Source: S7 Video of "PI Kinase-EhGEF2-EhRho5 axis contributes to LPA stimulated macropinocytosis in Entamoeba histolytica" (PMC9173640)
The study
The authors ask how EhRho5, a Rho-family small GTPase of this human gut parasite, is regulated when trophozoites are stimulated with LPA, a lipid found in host blood, and whether PI kinases take part.

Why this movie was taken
It is a FRAP (photobleaching) experiment on live, serum-starved trophozoites expressing GFP-EhRho5 (shown in grey). Cells were given 15 µM LPA for 15 min, then DMSO (vehicle control, left panel) or 100 nM wortmannin, an inhibitor of PI3 and PI4 kinases (right panel), for 15 min. A small region of plasma membrane was bleached with the laser and then followed by confocal imaging, one image every 1.6 s. The printed clock runs from 0 to 43 s. The exact bleach frame and bleached spot are not marked in the two frames seen. The length of the yellow scale bar is not stated for the movie (10 µm in the related figure).

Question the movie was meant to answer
How does GFP-EhRho5 fluorescence at the bleached plasma membrane behave over time with and without the inhibitor?

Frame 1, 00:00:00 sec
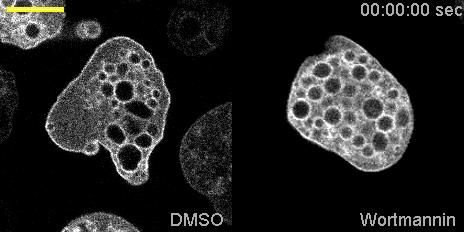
EhRho5 is a Rho-family GTPase, a switch that in its GTP-bound form typically acts through effectors on actin. In other cells, Rho proteins hold to membranes through a C-terminal lipid anchor, often helped by basic residues that bind phosphoinositides, and a GDI can extract them into the cytosol. LPA has already stimulated these trophozoites; wortmannin should then lower PI3- and PI4-kinase products. Bleaching a membrane patch asks how quickly unbleached GFP-EhRho5 replaces the bleached molecules, by sliding along the membrane or exchanging with the cytosol. A fixed pool would leave a lasting gap.

At time zero, GFP-EhRho5 sits on the plasma membrane in both cells, and also in the cytosol and around the vacuoles, whose unlabelled lumens are probably macropinosomes or other endocytic compartments. The DMSO cell has a thin, nearly continuous rim standing out from a dimmer cytosol, and its broad vacuole-free lobe is probably a pseudopod. The wortmannin cell is more compact and packed with vacuoles; its surface stands out less from a brighter interior, consistent with weaker membrane retention, although one cell per condition and differing expression cannot establish that. Neither cell shows a clear bleached gap; the dim surface near the wortmannin cell's notch could simply lie out of focus.

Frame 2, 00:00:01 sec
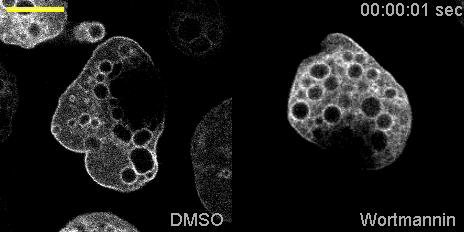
The laser has now destroyed GFP fluorescence along one flank of the DMSO cell and the lower edge of the wortmannin cell, so both recoveries start here. These dark zones are bleached EhRho5, not lost protein, new vacuoles or retraction. They reach deep into the cell, erasing cytosolic signal and vacuole rims too, so nearby cytosol must refill before it can resupply the membrane.

The membrane is almost fully bleached at the centre of both zones: the DMSO flank keeps only a broken trace, a few percent of its former rim, and the wortmannin edge none. A rim that reappears at either centre must therefore be unbleached EhRho5 arriving from elsewhere, not survivors. Toward the ends of each zone the rim is only partly dimmed.

The DMSO cell has also bulged a broad lobe beside its former notch, and vacuoles now occupy the once-clear lobe, probably by pressure-driven cytoplasmic flow. Such flow could carry unbleached EhRho5 inward alongside diffusion. The change is large for one interval, so the clock may omit time spent bleaching. The wortmannin cell barely changes shape.

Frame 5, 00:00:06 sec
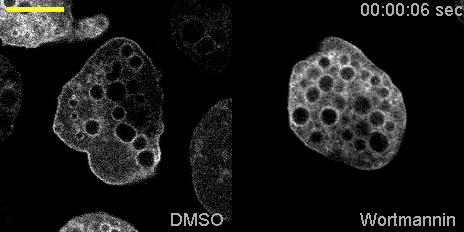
Unbleached GFP-EhRho5 is now refilling both cells, fastest through the wortmannin cell's cytosol. Within about two seconds its dark zone holds enough signal to reveal vacuoles the bleach had hidden, and by 6 s cytosol near the bleached edge has regained roughly 60% of the level in the unbleached interior. Such speed fits a freely diffusing pool, perhaps GDI-bound, though cytoplasmic flow may help. In the DMSO cell the same zone has reached only about a quarter, perhaps because its bleached area is larger and its cytosol dimmer.

The two bleached membranes nevertheless return in step, each to about a quarter of its unbleached rim by 6 s. In the DMSO cell this is a thin, patchy rim that exceeds the cytosol beside it, so EhRho5 is probably binding from the cytosol or sliding along the membrane. At the wortmannin bleach centre the edge is no brighter than the cytosol. The DMSO cell's unbleached rim meanwhile dims by about a quarter, as expected if its EhRho5 moves away and mixes with bleached protein.

A small bump appears on the DMSO bleached flank by 4 s. Its vacuoles keep shifting, and the lower lobe is largely clear again, so cytoplasm is still streaming.

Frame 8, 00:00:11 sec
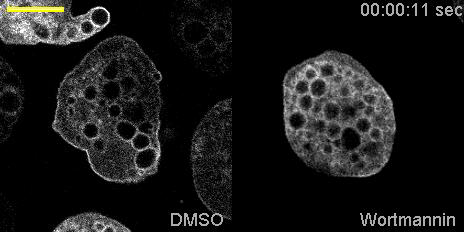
Cytosolic EhRho5 continues to even out in the wortmannin cell while its bleached membrane lags behind. By 11 s cytosol near the lower edge holds about two-thirds to four-fifths of the level in the unbleached interior, but the bleached edge only about a third of the unbleached rim, and it does not stand out from the cytosol beside it. Supply is still incomplete, so it could contribute to the lag; weak binding after loss of PI-kinase products would also fit. Its vacuoles have reshuffled and the upper notch has smoothed out, so this cell is streaming too and mixing probably helped the refill.

The DMSO cell's bleached interior is patchier, a third to a half refilled, yet its flank carries a thin rim at a little under half the opposite rim. The membrane difference between the two cells is therefore still modest. The bump on this flank rounds into a small EhRho5-ringed protrusion by 9–11 s, perhaps a bleb or an early macropinocytic cup. Faint signal just outside the lower flank at 11 s suggests another protrusion beginning outside the focal plane.

In an unbleached neighbour, vacuoles with strong EhRho5 rims appear one after another in an extension, moved in by flow or into focus.

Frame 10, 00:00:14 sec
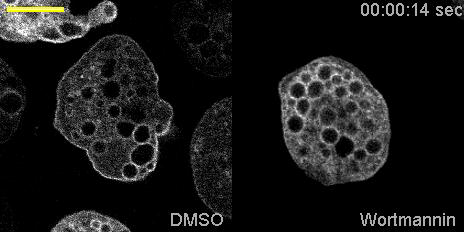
The DMSO cell has pushed a rounded lobe out of its bleached flank, and GFP-EhRho5 outlines it, most clearly on its lower side. The lobe enters the focal plane within one 1.6 s interval, but blurred signal was already present outside the neighbouring flank at 11–12 s, so some of this protrusive burst probably began above or below the plane. A smooth, rounded, fast-appearing front fits a pressure-driven bleb, in which membrane lifts off the cortex and cytosol rushes in. The flow could deliver unbleached EhRho5, but membrane drawn in from the brighter flank below could also supply the rim. Brightness here therefore no longer reports exchange alone. A curved EhRho5 line at the lobe's lower end could be a vacuole or a membrane fold. The small ringed protrusion has flattened or left focus, with no visible vacuole replacing it, so uptake through it is not shown. Vacuoles have also moved back into the lower lobe.

The wortmannin cell bulges more gently at its bleached lower edge, which is nearly vacuole-free. Cytosolic EhRho5 there is still slightly dim, and the membrane still forms no distinct rim, so its lag persists despite continued streaming.

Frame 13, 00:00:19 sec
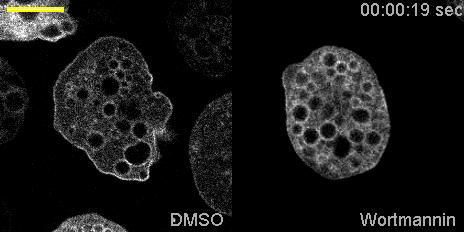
GFP-EhRho5 has reached full relative strength along much of the DMSO cell's bleached flank, where the new lobe has stopped expanding. The rim there is now about as bright as the opposite, unbleached rim, whereas at 12 s, before the lobe appeared, it was about 60%. EhRho5 has spread over bleached or newly exposed membrane, by cytosolic binding or lateral flow; membrane carried in by the bleb probably contributed. The lobe reaches about its present size by 16 s, which fits a bleb that has stalled, probably as cortex reassembles beneath it, though actin is unlabelled. A tiny EhRho5-ringed compartment at its upper neck could be a small vesicle or a fold. The curved line at its base is gone without leaving a vacuole, so completed uptake is not shown there. The lower lobe has narrowed to a corner, beside a protrusion that stays out of focus.

In the wortmannin cell, vacuoles stream back into the bleached end and its cytosol is now almost even. Its bleached edge lags clearly, at about half the brightness of its unbleached flanks, which keep a faint rim. A blunt, dim lobe appears at the opposite, unbleached end; its dimness is probably thinness or focus, so motility persists.

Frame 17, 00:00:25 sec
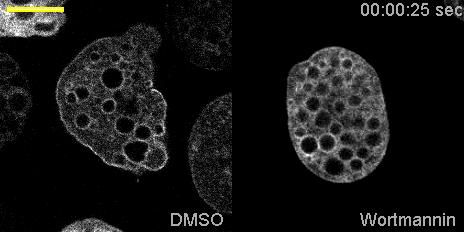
The DMSO cell is relocating its protrusive activity, while EhRho5 becomes concentrated on the older side lobe. That lobe has flattened and its EhRho5 rim is now brighter than the opposite, unbleached rim, especially near its upper neck, so the bleached flank holds ample unbleached protein. Exchange, lateral flow and membrane folding could all contribute. By 24 s a rounded compartment appears at the lower corner, where an out-of-focus protrusion had hovered; its lumen carries cytosolic signal, unlike the dark neighbouring vacuole, so it is probably a bleb rather than a macropinosome. By 25 s another lobe has erupted from the upper end, beyond the most strongly bleached membrane, with only a weak rim, consistent with cytosol arriving before EhRho5 accumulates, or with focus.

The wortmannin cell stays rounded while vacuoles pack its bleached end. Its bleached edge can now be traced but is still about a quarter dimmer than the unbleached flanks, so membrane recovery is advanced yet incomplete. Because even those flanks barely exceed the cytosol, low membrane enrichment and slow refilling both separate this cell from DMSO. Its formerly dim upper lobe has filled with cytosol.

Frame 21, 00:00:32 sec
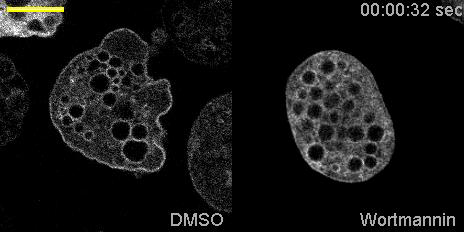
The DMSO cell is still blebbing at two sites, and GFP-EhRho5 marks membrane at both. Its bleached flank throws out a round bleb between 27 and 29 s. The bleb is already outlined when first seen, so much of its EhRho5 probably arrived with membrane from the enriched lobe beneath rather than by fresh cytosolic binding. By 32 s it has broadened into an angular lobe, consistent with cytoplasm filling it and cortex reforming.

The unbleached upper lobe swells more gradually and now has a clear rim, supporting later EhRho5 accumulation, though better focus could contribute. Small vacuoles crowd its base but stay out, so something there, perhaps residual cortex, may sieve them. The lower-corner compartment now opens into the cytoplasm, strengthening the bleb interpretation.

The wortmannin cell only smooths its upper shoulder and shuffles vacuoles. With its cytosol nearly even and bleached and unbleached edges similarly faint, low membrane enrichment explains its appearance better than a persistent bleach gap.

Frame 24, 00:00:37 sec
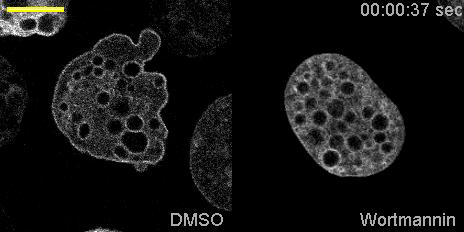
The DMSO cell keeps remodelling its surface, with GFP-EhRho5 outlining each new protrusion. A finger beside the upper lobe comes into view by 33 s with a dark, EhRho5-ringed lumen at its tip; by 37 s the finger is filled with cytosolic signal and the ring is gone. It could be a bleb filling with cytosol, or a fluid-filled cup or vacuole leaving focus; closure and inward transport are not seen. At the upper corner of the bleached side lobe, a small ringed compartment appears at 33 s and persists as a dark vacuole just under the membrane. This is a better macropinosome candidate, though it may have drifted into focus. The bleached flank keeps a distinct rim while its outline flattens.

The wortmannin cell bulges slowly beside its bleached end. Its vacuoles largely keep their arrangement and turn together, so partial rotation probably adds to flow. Plasma membrane enrichment remains weak, yet one large vacuole has a clear EhRho5 rim, so membrane association is not abolished everywhere.

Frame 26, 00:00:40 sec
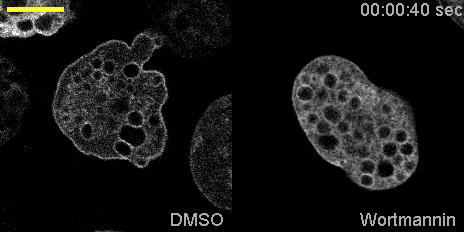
The wortmannin cell suddenly breaks its compact shape, so PI-kinase inhibition has not abolished forceful protrusion. Between 38 and 40 s its bleached end surges outward into a broad lobe set off by a waist, and a cluster of vacuoles is carried in with the cytoplasm. Pressure-driven flow through a locally weakened cortex would fit, probably with contraction at the waist, though neither actin nor myosin is labelled. The lobe has cytosolic GFP-EhRho5 almost as bright as the cell body, but its outer edge has little distinct rim. The unbleached flank keeps a thin one, and the brighter membrane at the lower notch could be folded or compressed.

The DMSO cell keeps a continuous EhRho5 rim on its bleached flank. Its upper lobe merges into the body outline, its finger bends and gains a small ringed bud at the tip, and a little bleb swells on the lower edge. The dark vacuole at the side lobe's corner has faded, so it could have left focus; this weakens it as a macropinosome candidate.

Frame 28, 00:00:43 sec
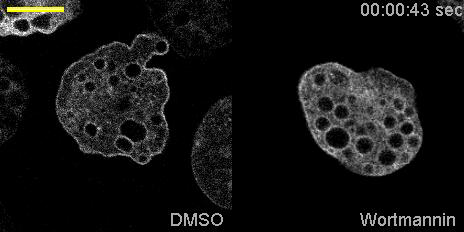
The wortmannin cell is already reversing its surge and redirecting cytoplasm. Its bleached end shortens, the lower waist widens, and a vacuole-poor lobe rises on the opposite shoulder, deepening the notch there. Contraction at one end probably drives cytoplasm toward a weaker cortex at the other, although tilting could contribute. The new lobe is dim with only a thin EhRho5 edge. A modest rim is clearer on the upper, unbleached flank, so membrane association is reduced rather than absent. One vacuole looks larger; fusion or a more central focal section could explain it.

The DMSO cell's bud becomes a dark, round, EhRho5-ringed compartment at the finger's tip by 41 s and persists. It is a plausible macropinosome or nearly closed cup, but no closure or inward transport is seen.

By the end, the DMSO flank has a clear EhRho5 rim. The wortmannin cell's bleached interior has refilled, with little membrane enrichment, but shape change and focus prevent comparing exchange rates by eye.

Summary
EhRho5, a Rho-family switch, divides between membranes and a cytosolic pool that can resupply them. At 0 s, GFP-EhRho5 formed a rim about twice as bright as the adjacent cytosol in the LPA-stimulated DMSO cell, but barely exceeded the brighter, vacuole-packed interior in the wortmannin cell. By 1 s the laser had almost fully bleached the membrane at the centre of each target, with much underlying cytosol.

The wortmannin cell's cytosol refilled faster, to about 60% of its unbleached level by 6 s against a quarter in DMSO, and was nearly even by 19 s, probably by diffusion plus streaming. The two bleached membranes first recovered in step, then parted as the DMSO cell blebbed.

The DMSO cell kept protruding: a side lobe at 14–19 s, further blebs at 25–32 s and a finger with a ringed tip compartment by 41 s, all eventually outlined by EhRho5. The wortmannin cell stayed compact until it surged at 38–40 s, then redirected its cytoplasm by 43 s.

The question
The movie answers partly. Relative to each cell's unbleached rim, the bleached membrane stood at about a quarter in both cells at 6 s, then 46% (DMSO) against about 36% (wortmannin) at 11 s. DMSO reached about 65% by 12 s and parity by 16–19 s; wortmannin was at about half at 19 s, three-quarters at 25 s and near parity by 30 s. Thus EhRho5 returned to both membranes, later in the wortmannin cell, but much of the divergence began as a bleb moved membrane into the DMSO flank, and rotation later brought other membrane into the wortmannin zone. The DMSO cell's unbleached rim also dimmed by about a quarter between 4 and 16 s while whole-cell signal barely changed, supporting redistribution of its membrane pool. Bleaching left only 55–60% of each section's signal by 6 s, so return to the original brightness could not be expected.

The clearest difference is low membrane enrichment with wortmannin, already present before bleaching. Another DMSO/wortmannin pair from this study differed in the same direction, less strongly. This fits PI-kinase products helping to retain EhRho5, but not which lipid: wortmannin inhibits PI3-kinases and type III PI4-kinases (PMC6563779). Rates and mobile fractions need corrected traces from many cells.

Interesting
1. EhRho5 may load onto bleb membrane after expansion. The DMSO side lobe's rim kept brightening after growth stopped (16–24 s), and the upper lobe's rim cleared later (25–32 s). It could help rebuild cortex; EhRho5 is reported to promote cytoskeletal reorganization for macropinocytosis and pseudopods (PMC11560011). Moderate to low confidence, since focus and membrane flow compete. Test: volumetric imaging with actin and membrane markers.

2. EhRho5 still ringed some vacuoles in the wortmannin cell, notably a large one at 37 s, while the plasma membrane was weakly enriched. Vacuoles might retain it through different lipids or partners. Moderate confidence in the pattern, low in the cause. Test: PI3P and PI4P probes, vacuole FRAP and an anchor mutant.

3. The wortmannin cell surged and reversed at 38–43 s, so this treatment did not abolish forceful shape change. Contractility may not need the inhibited kinases, or inhibition was incomplete. High confidence in the movement, low in the mechanism. Test: measure lipid depletion, add myosin inhibitors and score many cells.

